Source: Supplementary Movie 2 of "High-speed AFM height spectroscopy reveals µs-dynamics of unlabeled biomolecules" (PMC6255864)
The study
The authors hold a high-speed atomic force microscope (HS-AFM) tip at a fixed point, or scan one line, to follow unlabelled molecules. The test case is purified annexin-V (human placenta), which binds supported DOPC/DOPS (8:2) bilayers on mica with calcium. Membrane-bound trimers (A5) can form a two-dimensional p6 lattice: a honeycomb of p6 trimers, with non-p6 trimers on the 6-fold axes.

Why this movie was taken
Fixed-point measurements depend on the scanner staying in position, so the A5 lattice was imaged repeatedly to measure sideways (x-y) drift. There are no cells or fluorescent labels; colour is height (full scale 1 nm, brighter is taken here as higher). Single panel, 100 nm frame, 1 s per image, about 5 min (319 frames), no printed clock. The frames were aligned afterwards by image correlation; the black borders are probably from that alignment. Calcium and protein concentrations for this movie are not stated.

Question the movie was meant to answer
How far, if at all, does the imaged area shift sideways under the tip over several minutes of imaging?

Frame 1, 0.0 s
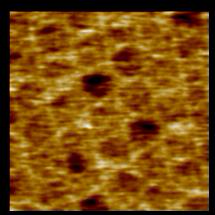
Annexin-V is a soluble protein that docks onto phosphatidylserine-containing membranes through bound calcium ions, which bridge its convex face to the lipid headgroups. On the bilayer it forms trimers, and neighbouring p6 trimers make contacts that lock them into a honeycomb with a unit cell of 17.7 nm (PMC6957514). Each honeycomb opening, on a 6-fold axis, can hold a non-p6 trimer with weaker contacts; in earlier HS-AFM work these trimers rotated within their cages. In cells, such annexin arrays are thought to help stabilise and repair damaged membranes. Here the lattice serves as a molecular ruler: if the p6 scaffold stays put, any common shift of its features reports movement of sample relative to tip.

The membrane is already covered by a continuous protein layer, so assembly is over. A few deep depressions, roughly 10 nm across, interrupt it. The middle one and the one right of centre lie about 33 nm apart, close to the 31 nm expected between second-neighbour cages, so they are probably honeycomb openings lacking a non-p6 trimer. The smaller lower-left pit, about 41 nm from the middle one, fits no cage-to-cage distance well and may mark a missing or displaced scaffold trimer. Individual trimers are not clearly resolved within the line-to-line noise, and one frame cannot reveal exchange, rotation or drift.

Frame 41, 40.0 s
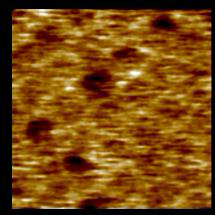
The lattice keeps its overall geometry while single sites change within about one image. The deep pit right of centre, on a cage position, fills between 3 and 4 s and stays filled, as expected if one non-p6 trimer dropped into a ready-made cage. In the same image the upper-right pit lies about 10 nm from where it was, well short of a cage spacing, so protein beside it may have rearranged as well. Ridges forming a honeycomb show up at 4 and 7 s, supporting the p6 reading.

Near the left edge a new pit opens at 26 s, in a scan whose lines are disturbed at the same height, so the tip may have knocked a trimer out. Afterwards the pit alternates between a cage centre and a spot about 6 nm above it, which suggests that loose protein moves within the defect. The lower-left pit, between cage positions, flickers and shifts by a few nanometres around 26–32 s, unlike the steadier middle and bottom-edge pits. It probably reflects a scaffold trimer that is missing or badly held. The source and destination of the trimers are unseen, and "assembly is over" should mean only that coverage is complete.

Because the frames were aligned, fixed pits alone cannot rule out drift. If the frame borders record the correction, the net shift is only 1–2 nm over 40 s, well below one lattice spacing.

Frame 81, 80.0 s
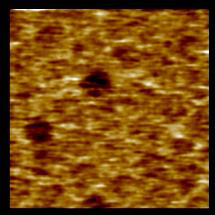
Two gaps closed, yet neither was centred on a cage, so this looks more like repair of the lattice than simple capture of non-p6 trimers. The lower-left pit vanishes between 41 and 42 s and the upper-right one between 52 and 54 s, and both are still filled at 80 s. The lower-left pit was smaller than an empty cage and about 7 nm from the nearest cage centre, close to a scaffold position; the upper-right one was also small and off-centre. A p6 trimer probably returned or shifted into each. Their source is unseen.

The left gap rearranges just as the lower-left pit disappears: it stretches downward at 42 s, lies about 7 nm below the cage centre at 43 and 47–48 s, and settles on the cage from 49 s. Neighbouring trimers may have moved together, although the two sites are more than 20 nm apart. The middle pit stays fixed, and the bottom-edge pit persists at the edge of the field. From about 52 to 56 s ridges again enclose many shallow openings, supporting an otherwise intact p6 scaffold.

If the borders record the alignment correction, sideways drift over these 40 s is about 1 nm, far below the lattice spacing.

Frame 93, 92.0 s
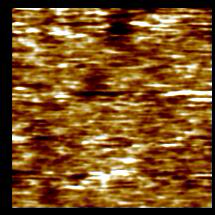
Two sites have probably lost trimers almost together. A deep pit opens near the top, just right of centre, at 88 s and remains through 92 s. Its position about 30 nm from the middle pit fits a second-neighbour cage, so a non-p6 trimer probably left. Another gap appears toward the lower left at 88 s, blurs in the 90 s scan, and is back and larger at 91 s. It lies about 24 nm from the older bottom-edge pit, so it is a separate vacancy, and about 7 nm from the nearest cage centre, so a scaffold trimer may be missing or displaced.

The trimers' destination is unseen. Line noise rises sharply at 91–92 s, after both gaps have opened, so a disturbance of the tip may be a cause, a consequence of loosened protein, or a coincidence.

The middle and left pits stay in register through 90 s, so the scaffold around them holds. Their fading at 92 s is not evidence of filling, because streaks along whole scan lines then make heights unreliable. The older bottom-edge pit is likewise hard to see at 91–92 s.

If the borders record the alignment correction, the sideways shift remains about 1 nm.

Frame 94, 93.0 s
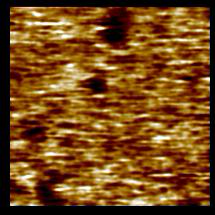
The middle and left openings were still empty, so their fading at 92 s was a measurement failure rather than capture of a trimer. Both are distinct pits again at 93 s, close to their earlier places, and the simplest explanation is that they stayed vacant while tip noise hid them. The top site also remains deep, now for several frames since 88 s, which strengthens the case that an occupant was lost there.

The lower-left gap that opened at 88 s is deep and elongated again, so a second loss looks real. It reaches almost to the bottom edge but lies more than 20 nm to the side of the older bottom-edge pit, which cannot be made out in this scan. The two should not be read as one pit growing deeper.

The top and middle pits are stretched or narrowed by 1–2 nm between these two noisy scans, too little and too uneven to be sliding of the p6 scaffold. If the borders record the alignment correction, it changed by about 1 nm along each axis, which may partly reflect poorer correlation with the 92 s scan rather than true drift.

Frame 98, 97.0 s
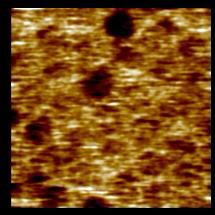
The scaffold is intact, while the recently opened gap persists and another site has probably lost its trimer. A pit opens at the left edge at 96–97 s, about one lattice spacing from the left pit, as expected for a neighbouring 6-fold site. It appears in a scan disturbed along lines at the same height, so the tip may have ejected the trimer; the field's edge cuts it, so a small shift of the imaged area may contribute.

The gap at lower left stays deep and elongated from 93 to 96 s and looks broken up at 97 s, too brief to call capture. To its right the original bottom-edge opening shows again from 94 s and is clear at 96–97 s. It had probably stayed vacant, hidden by noise and by the edge of the field, so its return is not a new departure.

Heights become more reliable partway through the 94 s scan, where line noise drops abruptly. Scattered shallow depressions then emerge, probably openings that are still occupied. The top-to-middle spacing is back near 32 nm from 94 s, after 27–30 nm in the noisiest scans, which supports scan distortion rather than scaffold sliding. If the borders record the correction, it wanders by up to 2 nm, with a net change below 1 nm.

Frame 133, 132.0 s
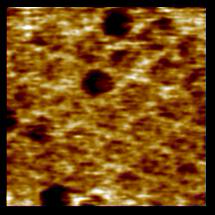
The lattice settled: the defect at lower left shifted onto a cage position and then stayed vacant. At 98 s its gap is still up and to the left; by 99 s it is compact, about 9 nm away, centred one lattice spacing (about 20 nm) to the left of the original bottom-edge opening, and it keeps that place to 132 s. A displaced or missing scaffold trimer was probably replaced from beside it, leaving a simple empty cage, because 9 nm is about the distance from a scaffold trimer to an adjoining cage. The original opening survives as a shallower, intermittent crescent that the field's edge increasingly cuts. The left-edge opening also persists, strengthening the case for a lost trimer.

The empty sites are not equally deep. The top and bottom-edge gaps are uniformly deep, while the middle and especially the left site are shallower in the same scans and often notched or crescent-shaped. A loosely held trimer could be moving in those cages faster than one image, although imperfect tip tracking could also notch a pit.

Top and middle pits remain about 31 nm apart, and shallow depressions between ridges fit an intact p6 scaffold. If the borders record the correction, sideways shift is 1–2 nm, spread through the interval and far below one lattice spacing.

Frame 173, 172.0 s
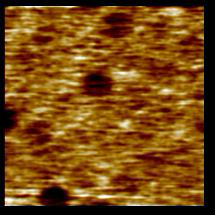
The top opening, vacated at 88 s, has probably captured a non-p6 trimer again. It is uniformly deep through 164 s, abruptly shallower and textured at 165 s, and still so at 172 s, while the bottom and left-edge openings remain deep, so a general loss of tip tracking is unlikely. The scaffold around it keeps its place, with top and middle sites still about 31 nm apart. A change within one second fits a single unit dropping into an existing cage. Its source is unseen, and the remaining texture suggests that it is loosely held.

The left site shows no new capture: its depth stays about the same through 163 s as before. Before 165 s it was clearly shallower than the vacant top site in the same scans, and at 159 s it is a dark ring around a higher centre, so it may have held a loosely bound trimer all along. Rotation cannot be judged at one image per second.

The middle opening lies between these two in depth and flickers without settling; its stripes at 172 s could be brief visits or the increased line noise.

If the borders record the correction, net sideways shift is about 2 nm, allowing for scatter of about 1 nm between images.

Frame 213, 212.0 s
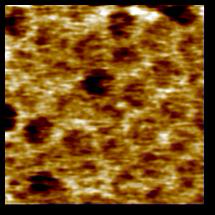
The lattice has probably rearranged locally, which the empty-cage picture alone does not explain. The bottom-edge vacancy stays put and compact through 208 s, becomes elongated at 209 s, and at 210–212 s lies about 8 nm away, up and to the left. The middle, left and left-edge sites barely move, so this is not drift. The step is well short of the 18 nm between cages and nearer the roughly 10 nm between a cage and an adjoining scaffold trimer. A p6 trimer may have shifted or left while the old gap was filled, so my reading of this pit as a simple empty cage is now doubtful.

The upper-right corner holds a second unstable defect. A small pit there shows intermittently until about 200 s, shifts toward the corner at 202 s, and from 204 s is a large deep gap that persists, so protein beside it has probably been lost or displaced. A pit also opens at the upper-left corner at 191 s and persists, probably a departure.

The middle site is shallow at 199 s while the bottom one stays deep, which favours a brief visit by a trimer over noise. As line noise falls, shallow depressions emerge about 18 nm apart, supporting an otherwise intact p6 scaffold. If the borders record the correction, net drift is below 1 nm.

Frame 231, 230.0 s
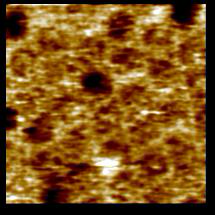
The lattice now contains mobile defects as well as fixed vacancies. The bottom-edge gap lies about 13 nm from its former cage at 214–215 s, is split in two at 218 s, shifts back down by 221 s, and by 230 s covers the place it held through 208 s together with an arm up and to the right. That arm shows in several scans from 222 s onward, so the gap has enlarged rather than simply returned. The deep upper-right gap also changes, stretching diagonally from 215 to 227 s before becoming compact again. Steps shorter than the 18 nm cage spacing suggest that scaffold trimers beside a missing one hop or detach and rebind, so the hole wanders; tip forces may help. In other HS-AFM work trimers joined and left the borders of annexin lattices on similar timescales (PMC6957514).

The middle and left-edge sites stay put, and the left site remains partly filled. Ridges enclosing shallow openings at 218 s support an intact p6 scaffold elsewhere. The upper-left site is deeper at 230 s, and a raised patch appears lower centre, but a single frame cannot separate loosely bound protein from a tip fault.

If the borders record the correction, net drift is below 1 nm.

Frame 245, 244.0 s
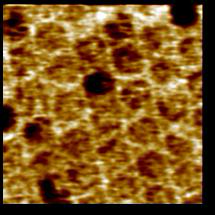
The bottom-edge gap keeps remodelling around a fixed base, which supports the mobile-defect reading. It alternates between a compact form, as at 232, 235 and 242 s, and one with an arm up and to the right, as at 231, 233, 237 and 239–240 s; at 244 s it is elongated with a short foot. The arm reaches roughly 10 nm, about the distance from a cage to an adjoining scaffold trimer, so rim trimers probably detach and rebind repeatedly within a second or two, perhaps with tip help.

The upper-left vacancy becomes striped and slightly shallower from about 241 s but stays a distinct pit at 244 s, as do the middle and upper-right gaps. A trimer may be visiting it, but this is too little to call capture. The left site fluctuates, and at 244 s only part of it is deep, as if its occupant were loosely held.

The raised patch is gone by 232 s, so it was no stable deposit. At 244 s ridged rings about 16–18 nm apart show the surrounding p6 scaffold intact. If the borders record the correction, drift since 230 s is 1–2 nm.

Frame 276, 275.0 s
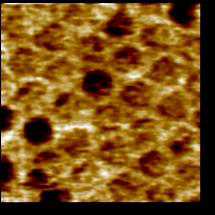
Three cages in a row now exchange trimers and neighbouring defects. From 250–251 s the bottom-edge gap spreads upward, opening the cage between it and the left site and often merging with it through about 260 s. From about 265 s the bottom gap is compact again while the cage above it remains a separate, shallower pit until 272 s. Trimers of the scaffold between them probably left and rebound.

The left site fills at 261 s, while the cage next to it is open, is shallow through 270 s, and is partly deep again at 271–272 s. At 273 s the scan is badly disturbed in its lower part; at 274–275 s the left site is a deep, round pit and the pit at the cage below it is gone. A trimer may have passed between these neighbours, one lattice spacing apart, though exchange with solution would look the same. The tip may have driven the last step.

The upper-left vacancy is still deep at 249–252 s but filled from 253 s onward, probably by capture. A new gap opens at the left edge, below the older one, at 250 s, in another disturbed scan. Its spacing of about 26 nm from the left pit does not fit neighbouring cages well, so a scaffold trimer may be missing, though the field's edge cuts it. The middle site stays fixed, and ridged rings persist. If the borders record the correction, net drift is about 1 nm.

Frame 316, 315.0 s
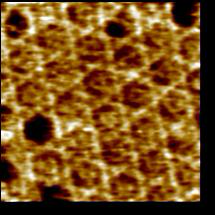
The middle opening, vacant since the start apart from brief visits, has probably captured a non-p6 trimer at last. It is still deep at 304 s, shallow at 305 s and stays so, and at 315 s holds raised material inside a darker ring, much like its neighbours. The change within one image fits a single unit entering the cage, and the left site stays deep in the same scans, so lost tip tracking is unlikely. This supports reading deep pits as empty cages and ringed ones as occupied; such rings now lie about 18–20 nm apart, showing an intact p6 scaffold.

Exchange also runs the other way. The upper-left site, filled through 299 s, is ragged and deep from 300 s, so its trimer probably left. The older left-edge site becomes shallower from 277 s, perhaps through capture, though the field's edge cuts it. The top site fluctuates; at 315 s it is briefly a compact pit slightly off the cage centre, so its occupant may be displaced. The bottom-edge gap changes outline but stays put.

If the borders record the correction, net drift is below 1 nm, against a cage spacing of about 18 nm.

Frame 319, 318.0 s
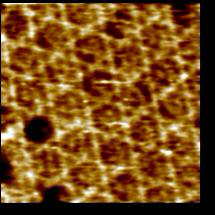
The lattice ends the movie still exchanging material at its weak points, with the scaffold intact. The middle site stays shallow in every scan, so a non-p6 trimer has probably remained there, which strengthens the case for capture. The left site stays deep and round, as expected for an empty cage.

The upper-left and top sites are deep through 317 s but shallow and textured at 318 s. The upper-right gap is striped at 316 s, smaller at 317 s and shallow again at 318 s. Trimers may have entered them, but all three lie in the same top band of one scan, so briefly poor tip tracking there could explain a joint change. The left site's depth later in that scan cannot exclude this, and no later frame can test it.

The lower left-edge and bottom-edge gaps persist among rings about 18 nm apart. If the borders record the correction, drift since 315 s is below 1 nm. If they also just contain the whole run's shifts, the sideways wander stayed within about 7–8 nm, under half a lattice spacing.

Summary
Annexin-V trimers bind phosphatidylserine lipids through calcium and join into a p6 honeycomb whose openings hold loosely bound non-p6 trimers. The layer covered the membrane from 0 s, so assembly itself was not seen. The framework largely kept its geometry while individual sites changed, often within one second. A cage right of centre filled at 4 s; two smaller, off-cage gaps closed at 42 and about 53 s, probably by scaffold repair. At 88 s the top site and a new lower-left site opened; the latter settled onto a cage at the bottom edge by 99 s, beside the original bottom-edge opening. The top site was partly refilled at 165 s. The upper-left site opened at 191 s, filled at 253 s and opened again at 300 s. The left site filled at 261 s and was deep again by 274 s. The middle site filled at 305 s and stayed so to 318 s. From 209 s the bottom-edge gap wandered and enlarged, spread to the next cage at 250–260 s, then became compact again. By 318 s, rings about 18 nm apart showed the intact honeycomb clearly. Known annexin lattice behaviour supplies the molecular interpretation; pits and rings alone do not identify the trimers.

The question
The lattice drifts by a few nanometres. While the middle site stays put after alignment to about 0.5 nm, the imaged area moves by about 4 nm along each axis between 0 and 318 s, roughly 6 nm in total. The distance from the start grows almost linearly, at about 0.018 nm per second or 1 nm per minute, matching the 0.0195 nm per second the authors report from the alignment itself. One axis drifts almost throughout and levels off late; the other holds within about 1 nm until roughly 100 s and then drifts back. Jumps of 1–2 nm between images are mostly alignment scatter, because the images were aligned at 0.5 nm per pixel; the noisy scans around 92 s are least reliable. The total is a third of the 18 nm cage spacing, negligible over seconds but not over minutes.

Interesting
1. Individual cages empty and refill, with vacancies lasting from seconds to nearly the whole movie. I am fairly confident that occupancy changes, less so about the source. The presence of non-p6 trimers is known to depend on calcium (PMC9778525), so vary calcium and free annexin and compare vacancy lifetimes.

2. Several gaps open or deepen in scans with the strongest line disturbances (26, 96, 250 and 273 s), at 26 and 96 s at the same height in the image, while the clearest fillings (4, 165, 253, 261 and 305 s) do not. The tip may eject trimers that later rebind by themselves. Moderate confidence, as noise could also result from loose protein. Vary tip force and compare intervals with and without scanning.

3. Defects wander in steps of about 6–10 nm, shorter than the cage spacing: the left gap at 26–48 s, the lower-left gap at 98–99 s and the bottom-edge gap from 209 s. Scaffold trimers at a defect may detach and rebind, letting the lattice repair itself. Moderately confident; faster imaging of one defect would show the intermediate steps.

4. One occupied cage, between the middle and top sites, keeps a dark crescent on its upper side in averages from 7 to 300 s, while averaging late frames makes the rings of most other cages nearly symmetrical. Its trimer may sit off-centre or tilt. Low confidence; reverse the scan direction to exclude a tip effect.

